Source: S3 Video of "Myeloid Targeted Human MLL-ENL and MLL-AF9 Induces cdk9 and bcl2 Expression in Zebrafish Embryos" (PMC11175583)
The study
The authors express human leukaemia fusion genes (MLL-ENL or MLL-AF9) in zebrafish embryos under the myeloid lyz promoter, by injecting DNA at the one-cell stage, and examine what this does to myeloid cells.

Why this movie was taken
It is the wild-type control in a check of heart function and blood flow; a matching movie shows an MLL-ENL injected embryo. The embryo is live, briefly anaesthetised and immobilised, at 72 hours post fertilization according to the text. It carries a spi1b:GFP reporter (a Gal4/UAS:EGFP line); spi1b marks myeloid progenitors and macrophages. There is a single greyscale panel, bright where there is fluorescence, apparently taken by epifluorescence on a Nikon AZ100 stereo microscope. The file has 120 frames of 640 by 480 pixels. No clock, scale bar or labels are visible in the frames supplied, and frame interval, magnification and orientation are not stated for this movie.

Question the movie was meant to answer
In a wild-type embryo, what do the spi1b:GFP positive cells do over time, and do any of them change position?

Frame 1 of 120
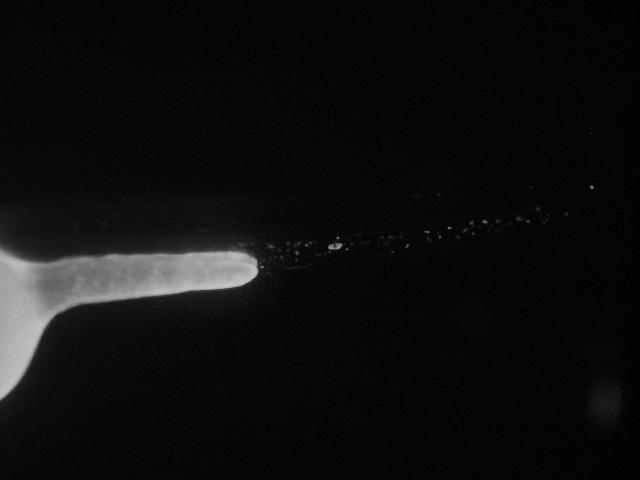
The spi1b:GFP cells lie mainly in a band along the ventral tail, from just behind the yolk extension toward the tail tip. This matches the caudal haematopoietic tissue, the niche around the caudal vein where blood stem and progenitor cells lodge and expand at this age. spi1b encodes Pu.1, a transcription factor that drives myeloid fate, so the GFP cells are probably a mix of progenitors and macrophages; the reporter alone cannot separate them. The yolk and its extension glow far brighter and more evenly, most likely from yolk autofluorescence, and could hide labelled cells there.

In other zebrafish work, the heart pushes blood tailward through the caudal artery and back through the caudal vein, while macrophages anchor in the niche or crawl through tissue. Labelled cells could therefore be carried fast by flow, crawl slowly, or stay put. This control should show which occur when no fusion gene is expressed.

At the start, dozens of small, separate GFP cells line the niche, with a few outside the band. One thin, curved streak, about ten cell widths long, runs along the ventral edge just behind the extension: probably a cell smeared during the exposure as blood carries it, though a long cell process would look alike in one frame. A larger bright body with a darker centre, farther tailward, may be a big macrophage or a tight cluster.

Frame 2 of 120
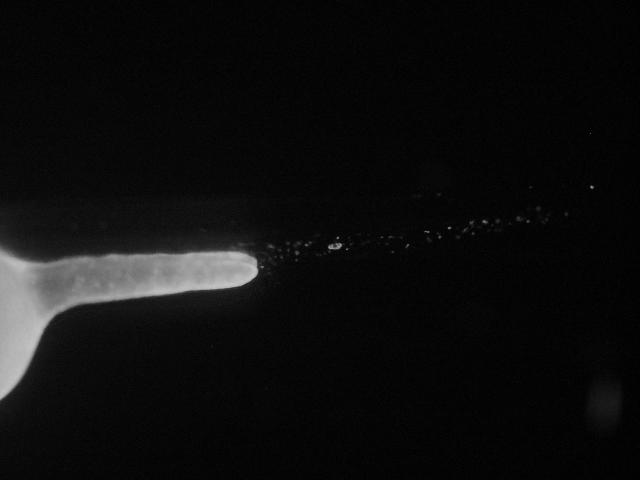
Blood is carrying at least one spi1b:GFP cell headward, while most cells stay put. The curved streak that lay along the ventral edge of the niche in the previous frame has moved on: it now bends dorsally around the tip of the yolk extension. This is the course expected where the caudal vein continues along the dorsal side of the extension toward the heart. A cell process is ruled out as the cause, since the whole streak was displaced by about its own length in one frame. Without the frame interval it gives a direction but no speed.

On the dorsal side of the niche, headward of the large bright body, a second labelled cell now shows as a faint spot. It lies where the caudal artery should run, but one frame does not show whether it is moving.

The neighbouring round cells, the large bright body and the cells toward the tail tip keep their positions, so the embryo did not shift. These cells are probably lodged in the niche or in tissue, although slow crawling would not show over one interval.

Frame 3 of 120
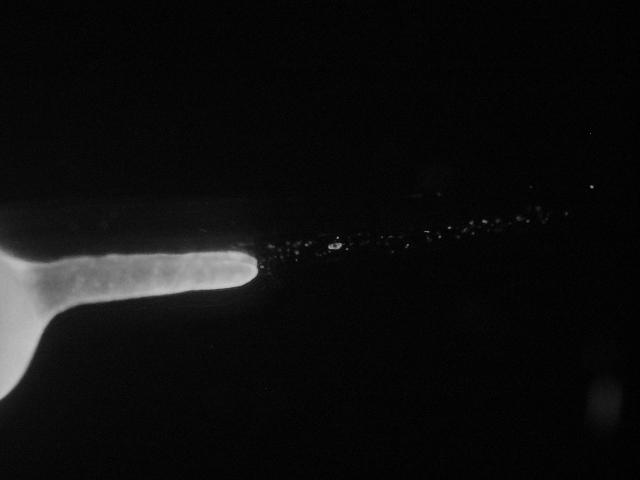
Blood flow is moving spi1b:GFP cells in both directions past a resident majority. The returning cell has cleared the bend at the extension tip. On the dorsal side of the niche, the faint spot headward of the large bright body has shifted tailward by several cell widths, as a cell in the caudal artery should. Along the ventral edge, a much dimmer streak passes below the large bright body and lies headward of a faint mark in the previous frame, so a second labelled cell is probably returning in the vein.

The cells just behind the yolk extension, the large bright body and the cells spaced toward the tail tip all keep their positions, which fits cells lodged in the caudal haematopoietic tissue or settled nearby. The dorsal and ventral travellers are close to background brightness, perhaps because each spreads its light along its path. Red cells carry no label here, so flow shows only when a GFP cell travels in it.

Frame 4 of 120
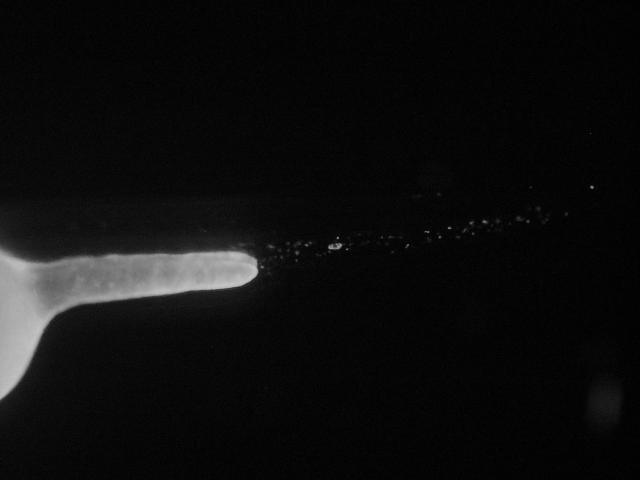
The blood keeps carrying the same faint travellers, while the resident spi1b:GFP cells hold their positions. The dorsal cell is now a weak smear tailward of the large bright body, and the faint ventral streak has moved headward to the stretch just behind the yolk extension. Opposite directions on the two sides of the niche fit outflow in the caudal artery and return in the caudal vein, although this frame's dorsal smear is barely above background.

The cell lying against the tip of the yolk extension, the dim, elongated ones just dorsal to it, the large bright body and the cells spaced toward the tail tip all stay where they were. Holding still while labelled cells pass fits lodging in the niche or settling in tissue; it cannot separate anchored progenitors from resting or slowly crawling macrophages. The yolk extension keeps its outline, and the changes in its mottling are no more than noise in its glow.

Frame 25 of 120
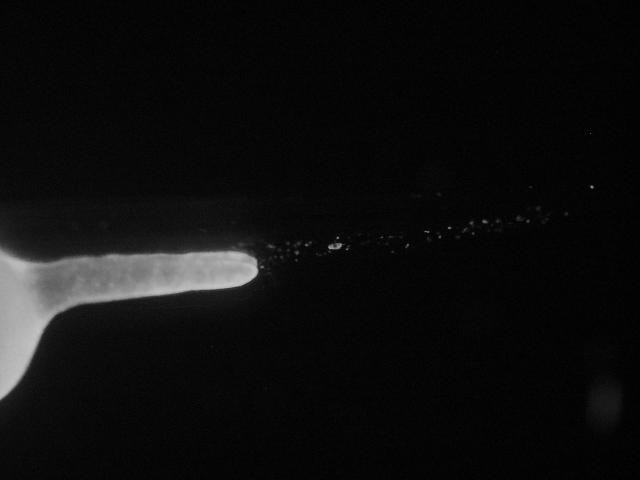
The heart is driving spi1b:GFP cells through the tail in pulses while most of the population stays in the niche. Over frames 5 to 11 the dorsal traveller goes on tailward past the large bright body and along the string of cells. It is compact and bright about every third frame and faint in between, as expected if it slows and speeds up with each beat. A dimmer streak returns headward along the ventral edge in frames 17 to 24, and in frame 25 another cell enters dorsally above the end of the yolk extension. The whole tail is also nudged by a small fraction of a cell width about every three frames, probably by the same pulse.

The large bright body, the string toward the tail tip and the dorsal outliers keep their places. One small cell just tailward of the large body does not: it creeps headward by about one cell width over this interval. That is far slower than the flow, so it may be squeezing through a narrow branch of the vein plexus, or rolling along a wall.

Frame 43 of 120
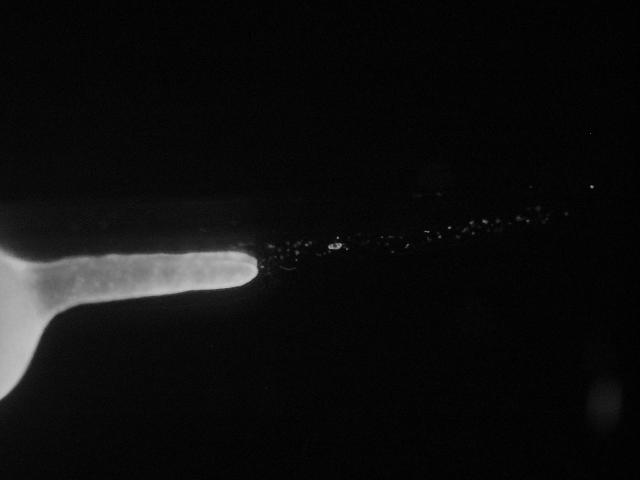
The blood carries one bright spi1b:GFP cell around the whole tail loop, while the resident cells stay in the niche. Over frames 25 to 34 it runs tailward along the dorsal edge, turns ventrally near the end of the band at frames 34 to 35, and by frame 43 has returned headward along the ventral edge to just behind the yolk extension. This route fits the caudal artery, its turn into the vein, and venous return.

The traveller averages about ten cell widths per frame in both directions. On the dorsal side its steps alternate strongly, with one short step and two long or middling ones about every three frames, at the rhythm of the tail's own pulse. On the ventral side, after the turn, the steps are more even. In other zebrafish work the caudal artery is likewise more pulsatile than the vein [PMC10721208]. The reporter does not tell us whether the traveller is a progenitor or a macrophage.

The large bright body, the cell at the extension tip and the string toward the tail tip keep their places. The small creeping cell tailward of the large body reaches that body's edge, moving faster after about frame 37.

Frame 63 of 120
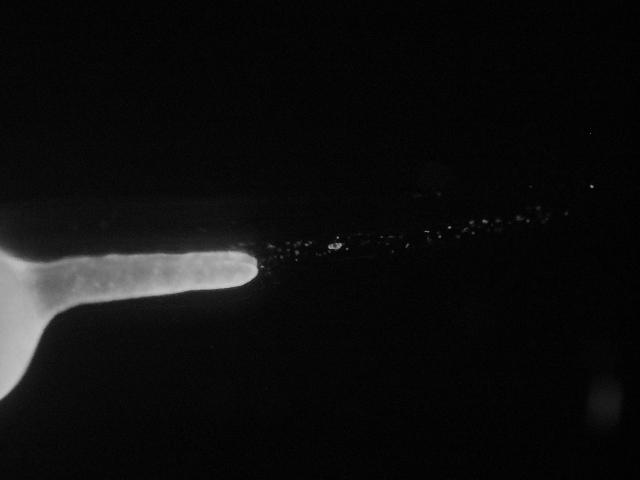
The pulse sends further labelled cells around the tail loop, while the resident spi1b:GFP cells remain in place. The bright traveller climbed around the tip of the yolk extension in frames 44 and 45, so it went on headward in the vein without lodging in view. Over frames 46 to 56 one cell, and around frames 49 and 50 a second close ahead of it, moved tailward along the dorsal edge. A dim streak came headward along the ventral edge in frames 46 to 50. Another is on its way headward between frames 61 and 63, and shows faintly below and tailward of the large bright body now.

The large bright body, the cell at the extension tip, the string toward the tail tip and the dorsal outliers keep their places, so adhesion or a position outside the vessel lumen probably holds them. The small creeping cell has slid headward onto the ventral flank of the large body and has stayed there since about frame 53. Contact with that body, or a narrow passage beside it, may be what stopped it. The faint dorsal line tailward of the large body is mostly stationary cells, although the travellers pass close by.

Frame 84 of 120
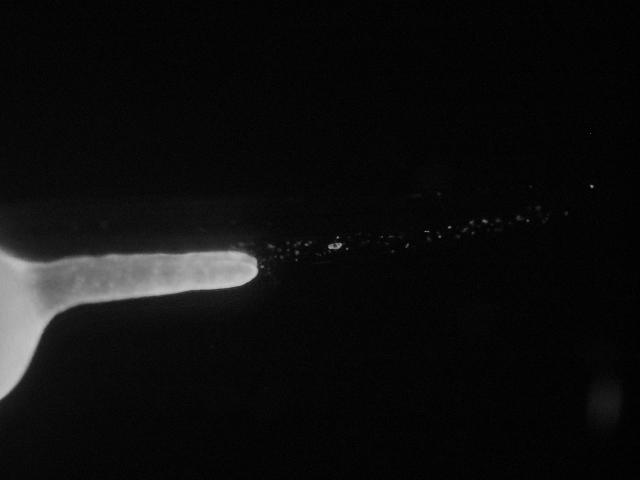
The blood is carrying another spi1b:GFP cell headward, by the same ventral route as earlier travellers. It can be followed from frame 79, well tailward of the large bright body, to frame 84, just headward of it. At frame 83 it is compact and bright, and in the frames on either side it is drawn out and dim. Spreading of its light as it speeds up therefore explains much of its faintness, and suggests that the vein also feels the pulse.

This was not the only passage since frame 63. The previous dim streak completed its return behind the yolk extension in frames 64 to 66, another faint one followed in frames 67 to 70, and on the dorsal side a weak spot moved tailward over frames 67 to 71. Traffic in both directions fits a heart that is still pumping.

The large bright body, the cell at the extension tip, the string toward the tail tip and the dorsal outliers keep their places. The small cell that slid onto the ventral flank of the large body is still held there.

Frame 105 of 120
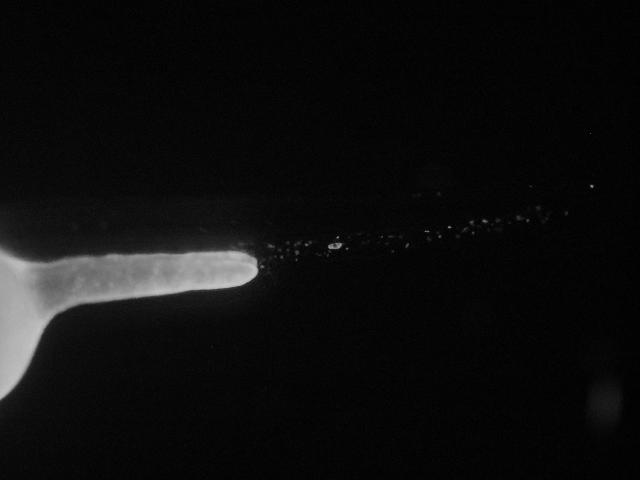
The niche is releasing one slowly moving spi1b:GFP cell while faster cells pass in the blood. The small cell held on the ventral flank of the large bright body began to leave it at about frame 95; by frame 105 it has come clear on the headward side, a couple of cell widths on, next to a short row of stationary cells. Something that held it, such as adhesion or a tight passage, has probably given way.

The ventral streak seen at frame 84 rounded the tip of the yolk extension in frames 85 to 87, so that cell returned toward the heart without lodging in view. Another dim streak took the same route in frames 95 to 100. On the dorsal side a cell moved tailward over about frames 97 to 104, most compact at frames 100 and 101. No clear traveller shows in frame 105 itself, but the pulse continues in the tail's small regular movement, so the heart has not stopped.

The large bright body, the cell at the extension tip, the string toward the tail tip and the dorsal outliers keep their places.

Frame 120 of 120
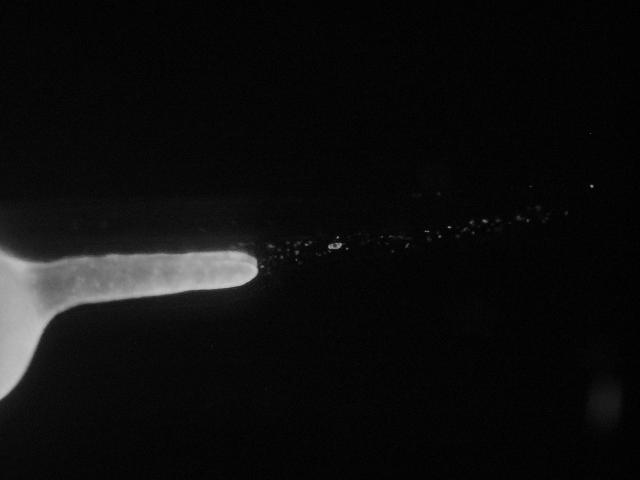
The spi1b:GFP population ends with most cells resident, one bright cell completing the tail loop and the released cell moving slowly headward. The bright traveller ran tailward along the dorsal edge in frames 106 to 114, again pausing about every three frames, turned ventrally at frames 115 and 116, and came back headward. At frame 120 it is a streak between the tail string and the large bright body, slightly dorsal of the usual ventral route. It makes the line of cells there look continuous, and has probably entered a branch of the vein plexus.

The small cell freed from the large body has glided headward and ventrally, by less than one cell width per frame, toward the main ventral channel. It takes about 14 frames to cover what a traveller covers in one. At roughly two cell widths per beat, it is still far too fast for crawling: macrophages on the larval heart move about 2 micrometres per minute [PMC7604347]. Slow flow or rolling in a narrow vessel is more likely.

The large bright body, the cell at the extension tip, the string and the dorsal outliers kept their places throughout. Cell identity cannot be judged, and the pulse gives a rate only per frame.

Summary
The caudal haematopoietic tissue, the blood-forming niche around the tail vein, holds most of this wild-type embryo's visible spi1b:GFP cells, while the heart repeatedly pumps others past them. About 60 spots, including the large bright body, the cell at the yolk extension tip, the string toward the tail tip and the dorsal outliers, kept their places relative to one another from frame 1 to 120. The embryo itself drifted by less than a fifth of a cell width.

Labelled cells run tailward along the dorsal edge of the niche, as in the caudal artery, and headward along the ventral edge, as in the caudal vein. At least five tailward and six headward passages occur. One bright cell was followed around the whole loop: tailward in frames 25 to 34, a turn at frames 34 to 35, then headward to the bend at the extension tip by frame 45. Another did most of the loop in frames 106 to 120. Tailward cells slow and speed up about every three frames, and the tail is nudged at the same rhythm, close to 2.98 frames, so this is probably the heartbeat.

One small cell behaves differently. It crept headward to the large bright body, rested on its flank from about frame 53 to 94, slipped free, and glided toward the ventral channel by frame 120.

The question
Largely answered. Most spi1b:GFP cells stay put. A minority circulate fast, about ten cell widths per frame, out along the artery and back along the vein. At least one moves slowly, with a long pause. Working heart and blood flow are supported by the two directions, the closed loop and the shared pulse.

The movie does not show which cells are macrophages or progenitors, and the bright yolk may hide some. Passages are minimum counts, since dim cells approach background. The frame interval is unknown, so neither speed nor beats per minute can be given, and a rhythm faster than half the frame rate could look slower. If the rhythm is one beat, the movie spans about 40 beats. At the 162 beats per minute reported for wild-type embryos a day younger [PMC10721208] that would be only about 15 seconds, and crawling at about 2 micrometres per minute [PMC7604347] would be invisible. Stillness here is therefore no evidence against crawling.

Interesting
1. The traveller's steps alternate strongly in the artery and are more even in the vein (fairly sure; best seen in frames 25 to 43). The pulse is probably damped at the turn and in the plexus. High-speed imaging with an endothelial reporter such as kdrl:mCherry and a simultaneous view of the heart would test it.

2. The slow cell was held for about 40 frames and then released, close to vessels that carried other cells freely (sure of the movement, unsure of the cause). It may have adhered to a vessel wall or been wedged in a narrow plexus branch. Some resident cells could then be lodged inside vessels. Confocal imaging with labelled vessels would locate it; blocking integrins would test adhesion.

3. The large bright body looks ring-like with a darker centre throughout. It could be a macrophage with a large vacuole, a cluster of cells or an autofluorescent pigment cell (low confidence at this resolution). Confocal imaging with mpeg1:mCherry, and comparison with siblings lacking the reporter, would separate these.

